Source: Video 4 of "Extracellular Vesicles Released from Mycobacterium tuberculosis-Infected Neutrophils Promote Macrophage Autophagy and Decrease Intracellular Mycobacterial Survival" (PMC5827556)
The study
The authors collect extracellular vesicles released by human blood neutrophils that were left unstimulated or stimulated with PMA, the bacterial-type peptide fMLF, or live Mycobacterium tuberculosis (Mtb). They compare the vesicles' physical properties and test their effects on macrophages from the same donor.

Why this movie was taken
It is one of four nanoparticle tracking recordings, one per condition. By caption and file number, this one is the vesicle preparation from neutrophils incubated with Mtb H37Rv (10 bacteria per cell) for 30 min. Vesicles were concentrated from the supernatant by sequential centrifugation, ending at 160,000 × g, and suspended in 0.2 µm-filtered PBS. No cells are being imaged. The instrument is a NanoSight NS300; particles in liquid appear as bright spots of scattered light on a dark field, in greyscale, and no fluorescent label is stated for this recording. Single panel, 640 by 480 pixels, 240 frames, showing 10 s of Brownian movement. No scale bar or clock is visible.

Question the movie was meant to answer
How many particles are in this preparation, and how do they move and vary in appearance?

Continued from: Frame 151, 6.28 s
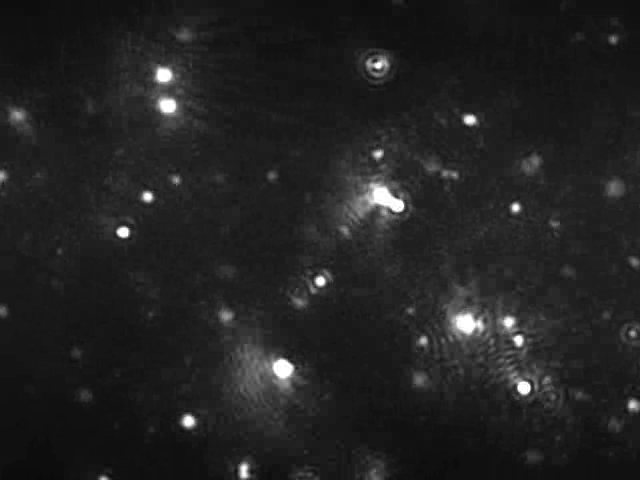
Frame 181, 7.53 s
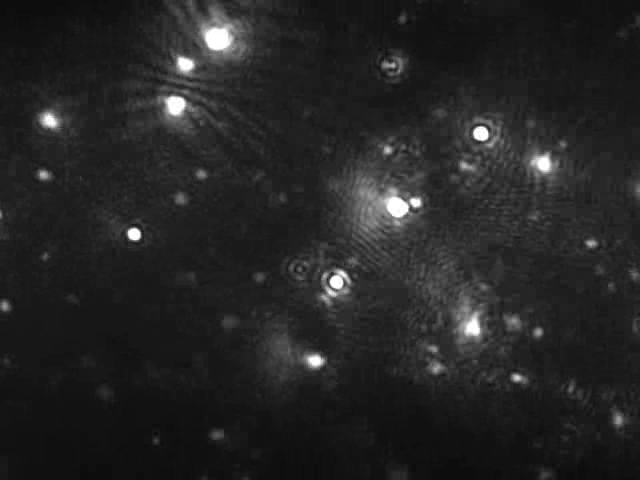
The particles keep diffusing while the slow rightward flow carries them, but not equally: of the two below the upper-left group, the upper advances about three times as far as the lower and both wander vertically. These look like free neighbours on a shared drift. The bright lower-right particle ends slightly left.

The two bright central particles stay close for another 1.25 s, moving right together while their gap fluctuates and their axis turns from diagonal to nearly horizontal. I gave passing too much weight; a loosely bound or touching pair is now more plausible, although slowly diffusing large particles could also remain neighbours this long.

The upper-left smudge relights in the next frame, at 6.32 s, and goes on blinking, bright at 6.44 and 7.03 s, faint at 6.61, 6.86 and 7.36 s, and bright again at the end. Three particles are thus present, though seldom equally bright. The dim patch near the left edge flares hugely at 6.36 s, from 6.61 to 6.74 s and at 7.20 s, then shrinks to a moderate spot as it drifts inward. Such reversals again fit large irregular particles or clusters tumbling, with interference possible.

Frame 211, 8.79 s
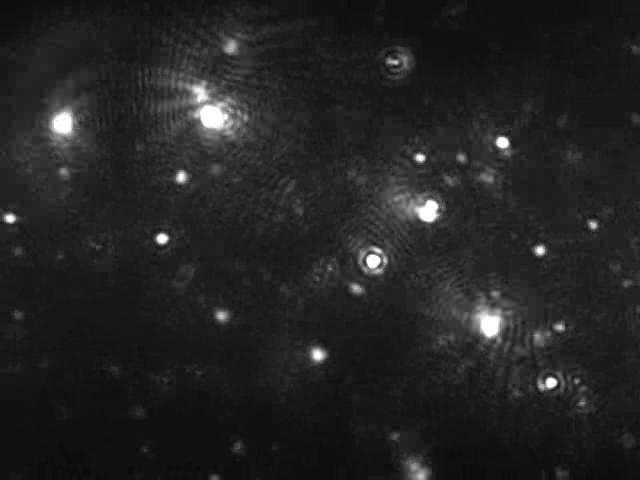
The suspension keeps diffusing on a slow rightward flow that still carries particles unequally. The bright ringed particle below centre moves well right and up, while the bright one below it and the ringed one near the top hardly advance; another below the upper-left group climbs without net rightward movement. Brownian steps probably explain much of this, though flow speed may also differ with depth.

The central pair stays together as it moves right. Its axis swings from nearly horizontal to steep by 7.70 s. It then alternates between one blob, around 7.8 to 8.0 s and 8.4 to 8.6 s, and two lobes, at 8.20 to 8.28 s and from 8.70 s, when the tilt has reversed. Remaining close through such swings strengthens the case for a tumbling bound pair or cluster, although interference could hide one member.

The scatterer below centre, now carried further right, peaks at 7.62 s, dims within one frame, partly returns, dims again and saturates by 8.79 s. A strongly ringed doublet above centre fades almost out between 8.58 and 8.70 s, while a compact neighbour that had been visible beside it brightens. They are two particles, so linking them as one track would be wrong.

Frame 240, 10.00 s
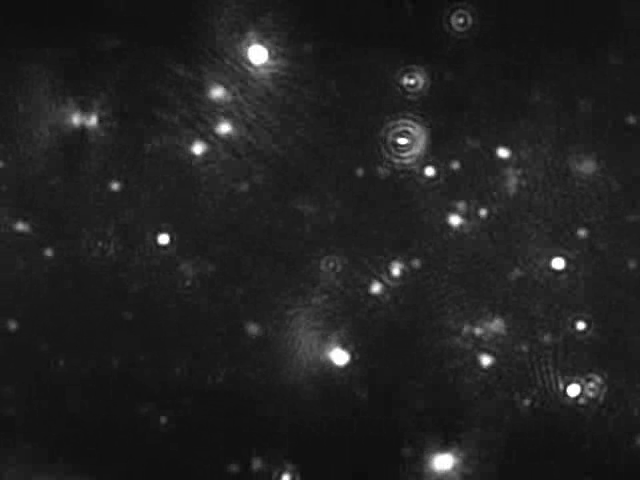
The suspension ends as it began, with passive diffusion on a slow rightward flow. Most particles that can be followed go right and several also move down, but one below the upper-left group climbs and its neighbour at middle left hardly moves.

The central pair opens into two clear spots by 9.21 s, and by 10.00 s the gap has roughly doubled, with a faint third spot beside them. I made too strong a case for a bound pair: free neighbours parting, or a loose cluster coming apart, now fits better.

The scatterer right of and below centre dims by 9.1 s, brightens again from 9.21 to 9.37 s, partly as two lobes, then stays a multi-lobed patch in place; it is probably a large irregular aggregate or several overlapping particles. The left-hand one has also faded, after a last peak at 9.00 s, while the faint uppermost-left particle becomes bright in most frames. Above centre, a ringed particle appears, nearly vanishes and returns by 10.00 s, so the number counted depends on the moment.

The recording supports a heterogeneous suspension, perhaps including clusters; without a label or particle-free control, neutrophil origin and any effect of Mtb remain unproven here.

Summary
Neutrophils shed membrane vesicles that can signal to macrophages. Here the cells are gone, and particles from the Mtb-exposed preparation move passively in PBS. Water molecules jostle each particle, while slow rightward flow, evident by 1.00 s, carries the suspension at about 2% of the field's width per second. A single-frame Brownian step is about five times larger than the drift per frame. The ringed particle near the top travels roughly a ninth of the field's width in 10 s, yet steps left between 2.43 and 3.77 s. No directed motion is seen.

Scattering changes much faster. The upper-right group flares and collapses within single frames, the elongated member last at 4.44 s before leaving view; other particles flare at the lower right edge (1.09 s), below centre (2.43 s) and near the left edge (6.36 s). Opposite changes at the same moment exclude lamp flicker; tumbling of large or irregular particles probably contributes, as may interference. Some neighbours part, while a central pair stays close from about 5.65 s until it opens after 9.1 s.

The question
The movie answers this partly. A strict count gives 38 particles at 0.00 s and 31 at 10.00 s (mean 32, range 20 to 50 per frame); counting fainter spots raises it to 48 or more, and entries and exits make the total larger. Blinking (1.67 and 1.76 s), hidden neighbours (2.93 s) and switching brightness (6.28 s) make single-frame counts unsafe. At one common threshold this recording averages about 47 spots per frame, against about 13 unstimulated, 11 with PMA and 8 with fMLF. That agrees with more particles here, but concentration also needs dilution, sampled volume and camera settings, which are not given.

Movement is answered most clearly. After drift is removed, the spread of displacements grows with time almost equally in both directions, as diffusion predicts. All four recordings drift, in different directions, so the flow belongs to the chamber. A published protocol expects no evident flow after the first seconds (PMC3760643). Appearance is very mixed, but brightness reflects depth, orientation and interference as well as size. Brighter particles wander only slightly less (rank correlation −0.31, 78 tracks), and dim ones are located less precisely. I measured no sizes, and no label shows neutrophil origin.

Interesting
First, a few particles flare enormously and repeatedly (0.00 to 4.44 s at upper right). Large saturated patches appear in 130 of 240 frames here, but in 7, 0 and 0 of the other three recordings, whereas ordinary blinking occurs in all four. The giants could be vesicle aggregates, debris or bacterial fragments. In other work, neutrophil vesicles released after Mac-1 receptor stimulation clump with bacteria (PMC7766779); whether that happens here is a guess. Fluorescent Mtb, a bacteria-only preparation and cryo-electron microscopy would help.

Second, some particles stay close for seconds, notably the central pair. Loose clusters could form on neutrophils, on released DNA or during pelleting; chance neighbours remain equally plausible. A dilution series, DNase treatment and gentler isolation, with pair lifetimes compared to random neighbours, would test this.

Third, the ringed particle near the top scatters fairly steadily for 10 s while others blink. Steady scatterers may be compact, near-spherical vesicles and blinkers irregular material; this is a guess, since focus and illumination differ. Membrane dye or CD66b-labelled tracking, with detergent lysis, could show whether steady scatterers are membrane-bound and neutrophil-derived.

